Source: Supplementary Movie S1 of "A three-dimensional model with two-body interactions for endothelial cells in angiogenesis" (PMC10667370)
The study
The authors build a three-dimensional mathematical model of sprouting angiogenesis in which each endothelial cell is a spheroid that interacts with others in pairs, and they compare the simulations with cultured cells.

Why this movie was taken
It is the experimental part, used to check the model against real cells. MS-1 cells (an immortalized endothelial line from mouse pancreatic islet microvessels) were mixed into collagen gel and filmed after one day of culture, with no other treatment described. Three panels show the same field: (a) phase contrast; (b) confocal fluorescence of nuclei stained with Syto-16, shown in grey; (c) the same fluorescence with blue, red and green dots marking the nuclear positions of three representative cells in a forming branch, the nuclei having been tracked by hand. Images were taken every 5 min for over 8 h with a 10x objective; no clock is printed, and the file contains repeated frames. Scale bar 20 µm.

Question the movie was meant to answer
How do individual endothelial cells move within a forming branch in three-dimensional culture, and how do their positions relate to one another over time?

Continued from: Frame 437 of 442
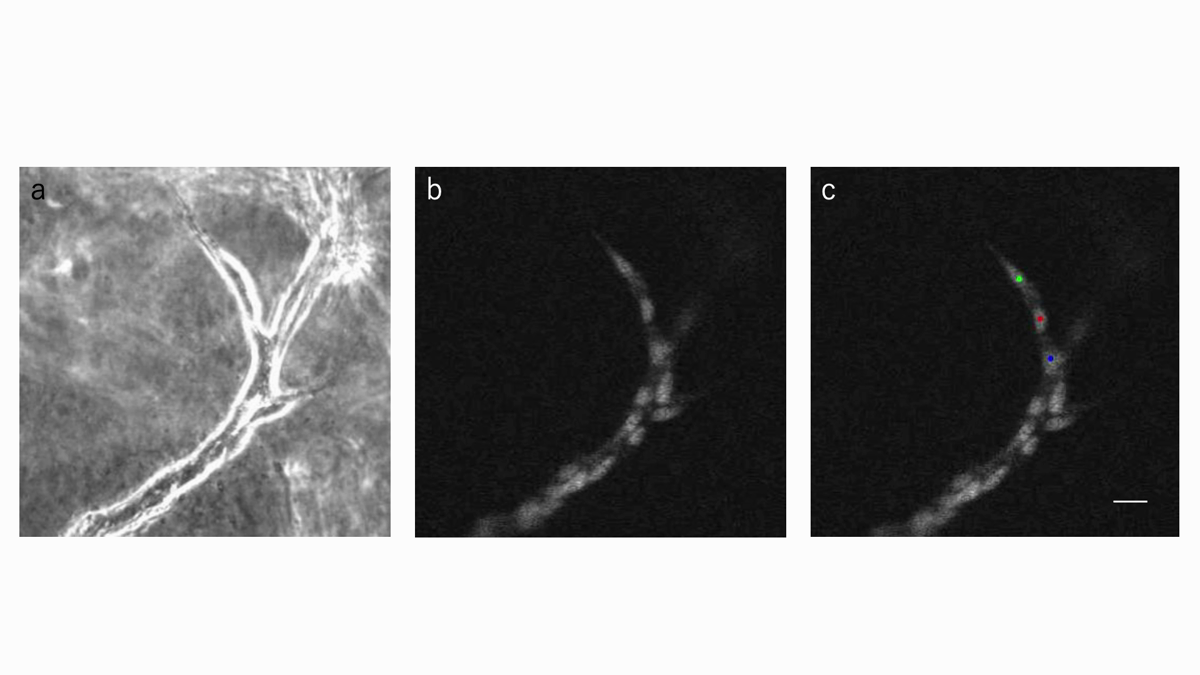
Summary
MS-1 cells in this established branch move back and forth as individuals within a file that stays continuous. Times take 5 min per distinct image, about 1.15 min per frame. The two followers swap order by about 0.65 h and swap back by 1.1 h; at 1.9 h the second cell draws beside the leader and turns back. Meanwhile the branch lengthens: over the first 3.7 h its fluorescent front and leading nucleus each advance about 20 µm. Around 3.7 h the leading pair moves tipward as the third cell retreats, stretching the rear gap to about 60 µm, and near-even spacing returns by 4.8 h. From about 6.2 h the front withdraws. The second cell becomes foremost by 7 h as the leader slides back, and the third overtakes the former leader by 7.2 h. A brief advance follows, then all three retreat by 8.2 h. The final order is second, third, first. The original leader ends about 43 µm stalkward, the others roughly 14–18 µm tipward. The front keeps only about 10 µm of its gain, so extension was real but mostly lost, probably through cycles of crawling, adhesion and release. On the flank, one nucleus travels about 25 µm out along a side process and returns to the stalk edge.

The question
The movie answers partly. It shows that nuclei move individually, reverse and exchange rank: followers swap (frames 27–35) and swap back (by 57), and the tip changes hands (343–364). Similar overtaking and U-turns occur in aortic sprouts [PMC6594931]. Position is therefore temporary. Neighbours relate loosely: they sometimes move oppositely (195), sometimes advance as a pair (147), and finally retreat together (424–430). Gaps range from near contact to about 60 µm, yet often even out (173, 252, 404), consistent with short-range repulsion and longer-range attraction. The movie cannot show which forces act. It tracks three nuclei in one branch, without cell borders; nuclei may shift inside long cell bodies, and where they merge while passing, identity rests on the hand tracking.

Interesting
First, the front changes occupant during retraction (frames 343–364), because one nucleus keeps its place while the leader slips. Retention, not faster invasion, might set tip rank. I am moderately sure of the motion and unsure of the cause. Mosaic membrane labels with paxillin imaging, or integrin β1 blockade, would test whether the stronger-gripping cell stays foremost.

Second, fine strands remain after withdrawal, and the front later advances along them (364–404). Old routes, as retraction fibres or aligned collagen, may guide re-invasion; the flank process also regrows after withdrawal. Confidence is moderate to low. Collagen reflection imaging with membrane-labelled cells, then laser cutting of the strands, would test this.

Third, a transverse Syto-16 bar appears in the stalk for only 10–15 min and is then replaced by a compact mass and a fainter spot (110–124), probably a mitosis oriented to add cells lengthwise. Mitosis is plausible, but no daughters were confirmed. H2B-GFP, tubulin labelling and z-stacks would settle it; blocking proliferation would test whether division affects mixing.

